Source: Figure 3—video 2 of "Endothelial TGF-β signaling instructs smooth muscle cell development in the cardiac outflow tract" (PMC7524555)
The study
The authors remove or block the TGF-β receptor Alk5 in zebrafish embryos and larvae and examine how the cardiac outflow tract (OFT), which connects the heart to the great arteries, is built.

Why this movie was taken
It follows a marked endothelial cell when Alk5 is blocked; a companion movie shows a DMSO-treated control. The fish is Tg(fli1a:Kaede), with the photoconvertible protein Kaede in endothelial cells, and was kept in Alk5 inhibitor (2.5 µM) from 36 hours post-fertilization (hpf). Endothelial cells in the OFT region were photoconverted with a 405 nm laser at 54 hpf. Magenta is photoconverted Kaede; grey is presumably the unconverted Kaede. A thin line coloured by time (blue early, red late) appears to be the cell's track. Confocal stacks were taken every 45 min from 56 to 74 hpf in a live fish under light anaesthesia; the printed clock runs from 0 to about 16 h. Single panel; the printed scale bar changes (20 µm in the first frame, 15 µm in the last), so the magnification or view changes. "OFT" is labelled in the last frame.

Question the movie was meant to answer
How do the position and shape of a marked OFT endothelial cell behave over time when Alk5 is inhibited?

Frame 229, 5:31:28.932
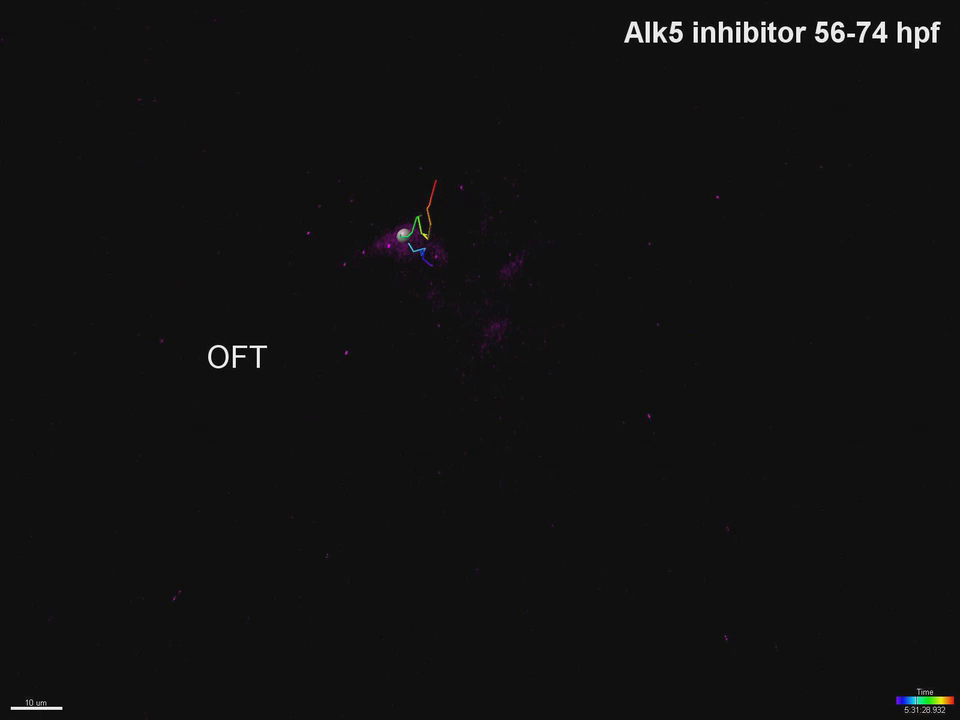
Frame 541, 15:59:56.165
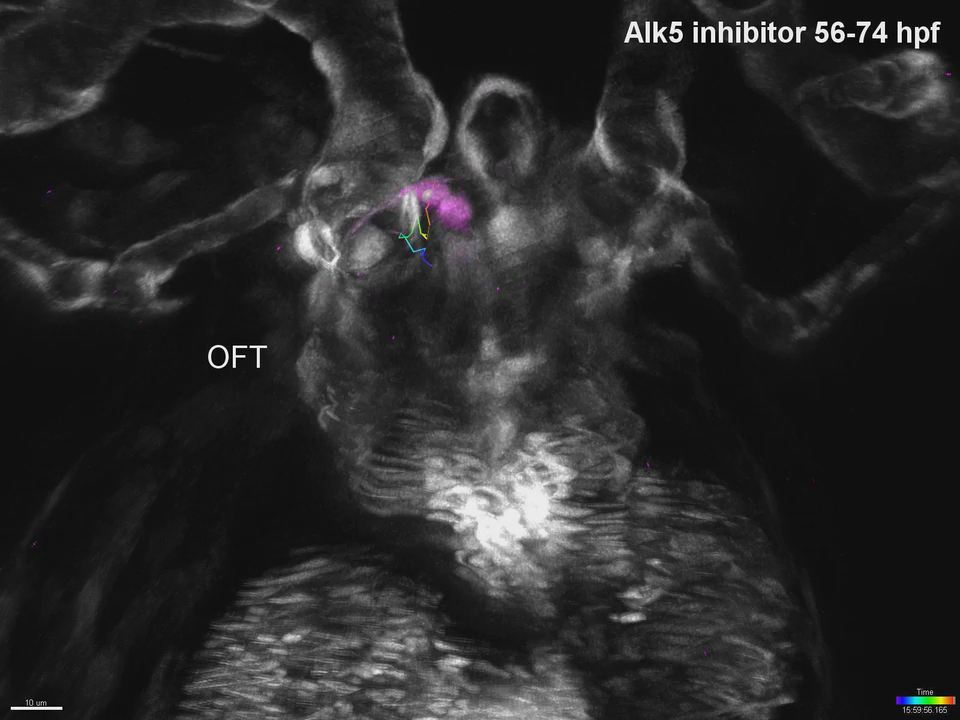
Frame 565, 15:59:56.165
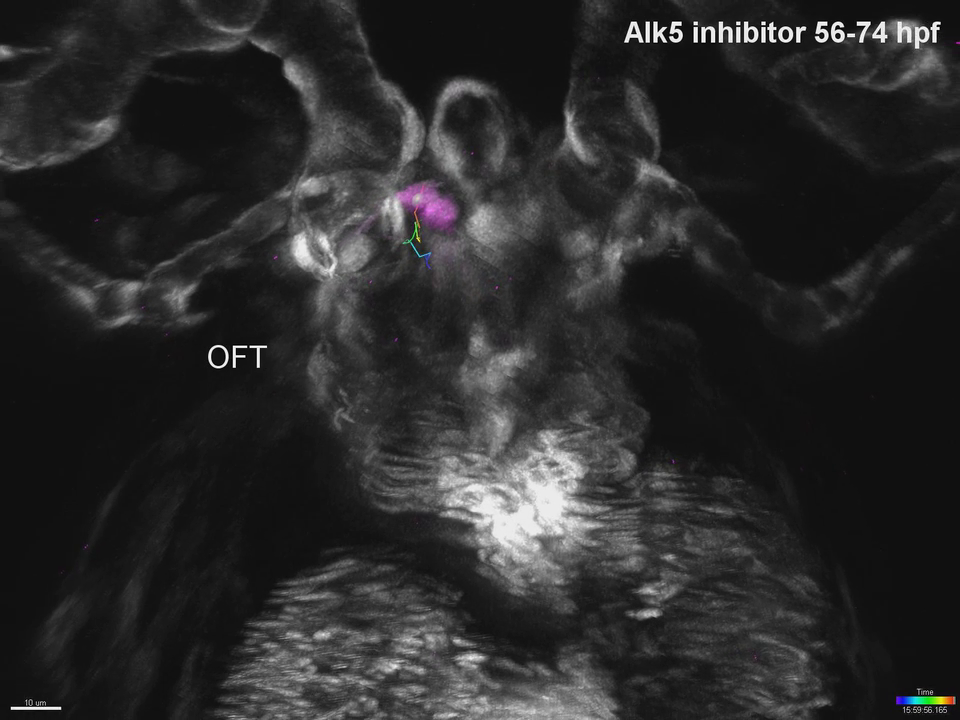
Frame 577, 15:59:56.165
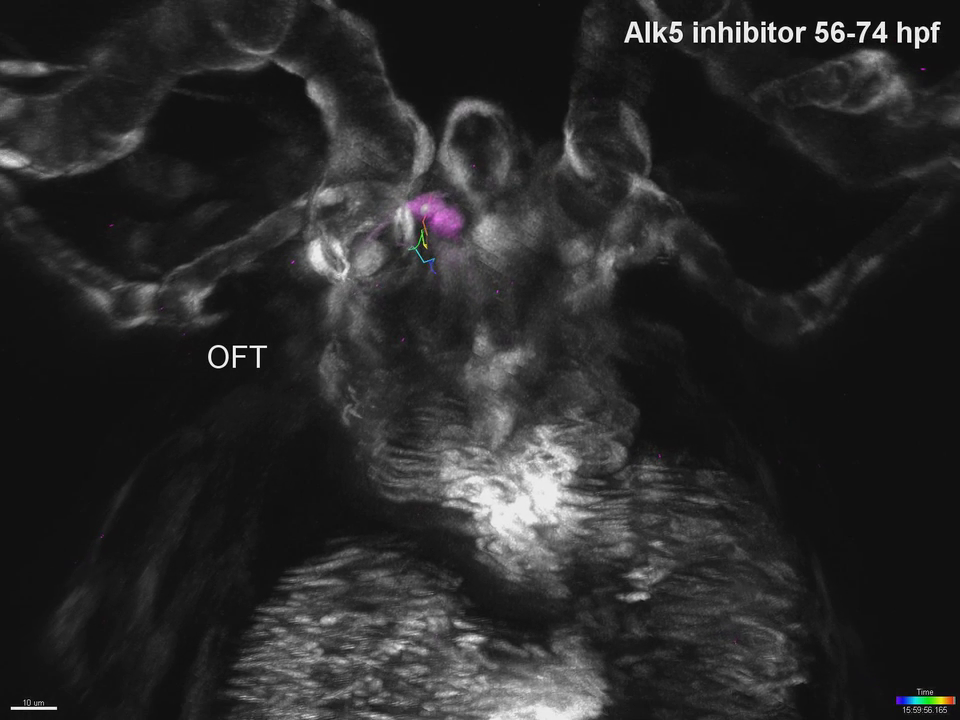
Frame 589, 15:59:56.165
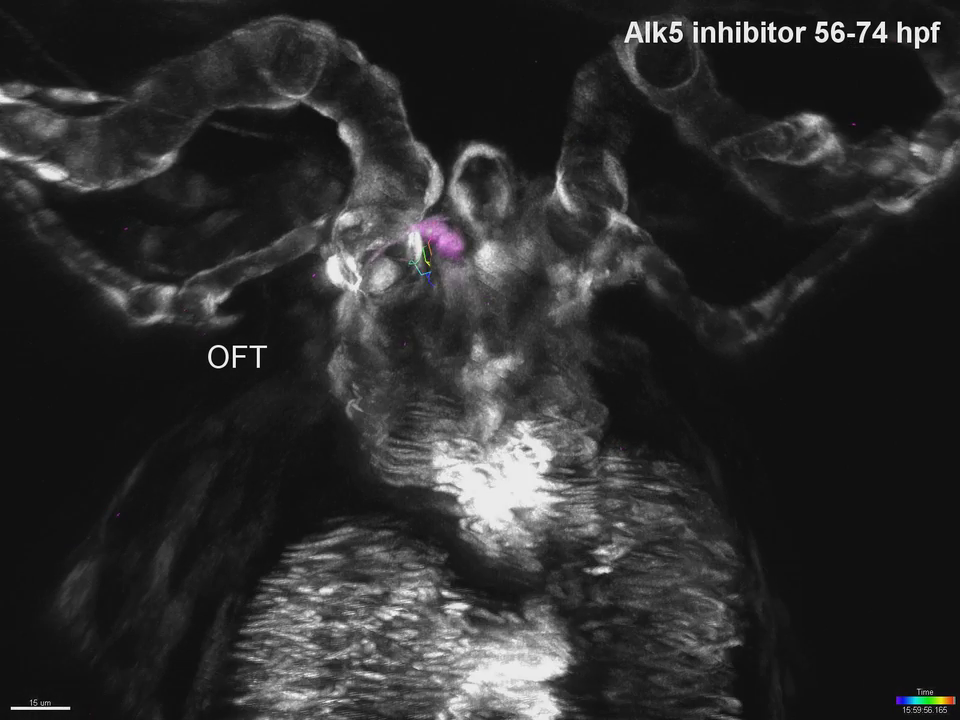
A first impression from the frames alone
A thin sideways process forms hours before the late distal advance and points across the path. The cell starts compact. It is wedge-shaped by about 5.5 h, and the notes record a faint lateral arm by about 7 h that is still visible at 16 h from several viewing angles. A trailing tail should form after movement and lie along the path, but this arm does neither. In other endothelia, cells that migrate within a sheet usually align with vessel or flow. A lasting transverse process could therefore be an anchor to the side wall, a misdirected leading edge without Alk5 activity, or the start of a contribution to the arch artery base. These are guesses from one cell.

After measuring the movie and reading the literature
Lasting sideways arm on an Alk5-blocked endothelial cell
In the one filmed zebrafish treated with an Alk5 blocker, a marked blood-vessel lining cell near the heart's exit stretched sideways and kept a thin, dim arm for about 8 hours, whereas the one filmed control cell lay sideways only briefly and then stretched lengthwise; the cause was not tested.

What could not be tested comes first. There is one inhibitor cell and one control cell, no membrane or junction marker, and no grey channel during the time-lapse. So neither Alk5 as cause, nor anchoring, nor active protrusion can be decided here.

Distal outflow-tract endothelial cells normally move into the new ventral aorta. The paper reports that with Alk5 blocked they stay in the tract and no ventral aorta forms. In the filmed inhibitor cell, compact at first, a thin left arm is clear from about 7.3 h (frame 282) to 16 h. A ridge walk finds it at 14 of 14 time points, mostly 8-12 µm long, and it survives the final rotation. It is dim: a left piece of at least 5 µm is scored in 14/14, 9/14, 6/14 and 3/14 time points as the threshold rises. Signal brightens about 3-fold through this period. The firmer fact is the cell's shape: its long axis stays within about 22 degrees of horizontal at 14/14 time points and its width doubles.

The arm precedes the last distal leg by about 5 h. It does cross that leg, but it lies only 14-39 degrees from straight behind the whole path after it appears. That weakens the argument that it cannot be a tail. While it lengthened, its tip stayed roughly in place and the body moved away, as for a stretched remnant. Against this, the early wedge arose while the cell drifted left, toward the arm, and late on the tip moved about 7 µm, more than the body. The late advance may partly be tissue growth. Two lobes mean the object may be two cells.

The control cell also lay crosswise near 6-8 h, with a lateral piece in 2/25 time points, then turned rostral; in the last five time points it has none (0/5) against 5/5 at the lower two thresholds in the inhibitor cell. In this pair persistence differs, not the ability to lie crosswise. Marked control cells at 54 hpf form a transverse band on the roof between the arches, and the inhibitor example has faint leftward magenta. The simplest reading, inferred, is a cell following that rim and remaining there.

The nearest paper is the source itself: it describes control elongation and little inhibitor movement, but I found no passage on the sideways shape or arm. This is a modest added detail. Scoring long-axis angle in the existing 9 DMSO and 7 inhibitor fish would test it.

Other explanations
1. Active but misdirected leading edge without Alk5. For: early wedge and leftward drift to about 6.7 h, with the arm on that side. Against: later the body moves away. Needs polarity and actin markers. About 20%.
2. Anchor to the side wall. For: tip roughly held in 282-450. Against: tip moves about 7 µm in 450-528, though tissue motion is unknown. Needs laser cutting. About 12%.
3. Contribution to the arch-artery base. For: points toward the left arch base at 16 h. Against: the body does not enter it by 16 h. About 10%.
4. Neighbouring cell, or two cells/daughters. For: two lobes at 202-253 and after 504; at higher thresholds the arm detaches from the body at many time points. Against: continuous with the left lobe in low-threshold contours. About 10% for the arm; two cells overall is open.
5. Wall fold or display artefact. Against: a thin thread visible for hours and during rotation. About 3%.
Separate rival for the 'late distal advance': tissue growth or drift. By eye the left arch-OFT notch moves about 40 px right and 30 px up between frames 62 and 543, comparable with the cell.

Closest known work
Nearest: PMC7524555 (source; passages and figures opened). Same movie and conclusion that inhibitor cells stay while control cells elongate rostrally. Left as new: the inhibitor cell is not merely static but elongates sideways and keeps a thin arm (1 of 1 cell), and the control passes through a brief transverse phase (1 of 1).
PMC13195751 (opened, passages): cites the source for TGF-beta-dependent anterior displacement 'via an unknown mechanism' and calls ventral aorta development poorly characterised; no single-cell shape.
PMC8990920 (opened, keyword passages): ltbp1/3 loss and OFT dilatation; no matching shape passage.
PMC10214536 (opened, passages): endothelial elongation needs talin and focal adhesions; other vessels, not Alk5.
PMC4895482 (opened, passages): flow-dependent polarity and elongation; not OFT.
PMC11632009 (opened, passages): alk1/endoglin cell size and alignment in trunk and tail.
PMC3795766 (opened, keyword passages): rearrangement in eye vessel pruning; no matching arm.
PMC11392406 (abstract only): endoglin and dorsal-aorta cell elongation.

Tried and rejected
Overlay artefact: rejected (track and spot masked, arm lies away from them). Noise only: rejected from frame 282, on low-threshold continuity and persistence; onset before 282 is unresolved. 'A trailing tail would lie along the path and this does not': holds only for the last leg. Fixed anchor in the image: not supported late. Control never transverse: false. Relative thresholds (10-20% of peak) often lose the arm, reported as evidence against a strong arm. The single 'longest thin piece' direction was unreliable (it jumped to the dim lower neighbour at 318, 414 and 504), replaced by the ridge walk and directional sectors. Beating-heart movies were not opened: they carry no marked cell.

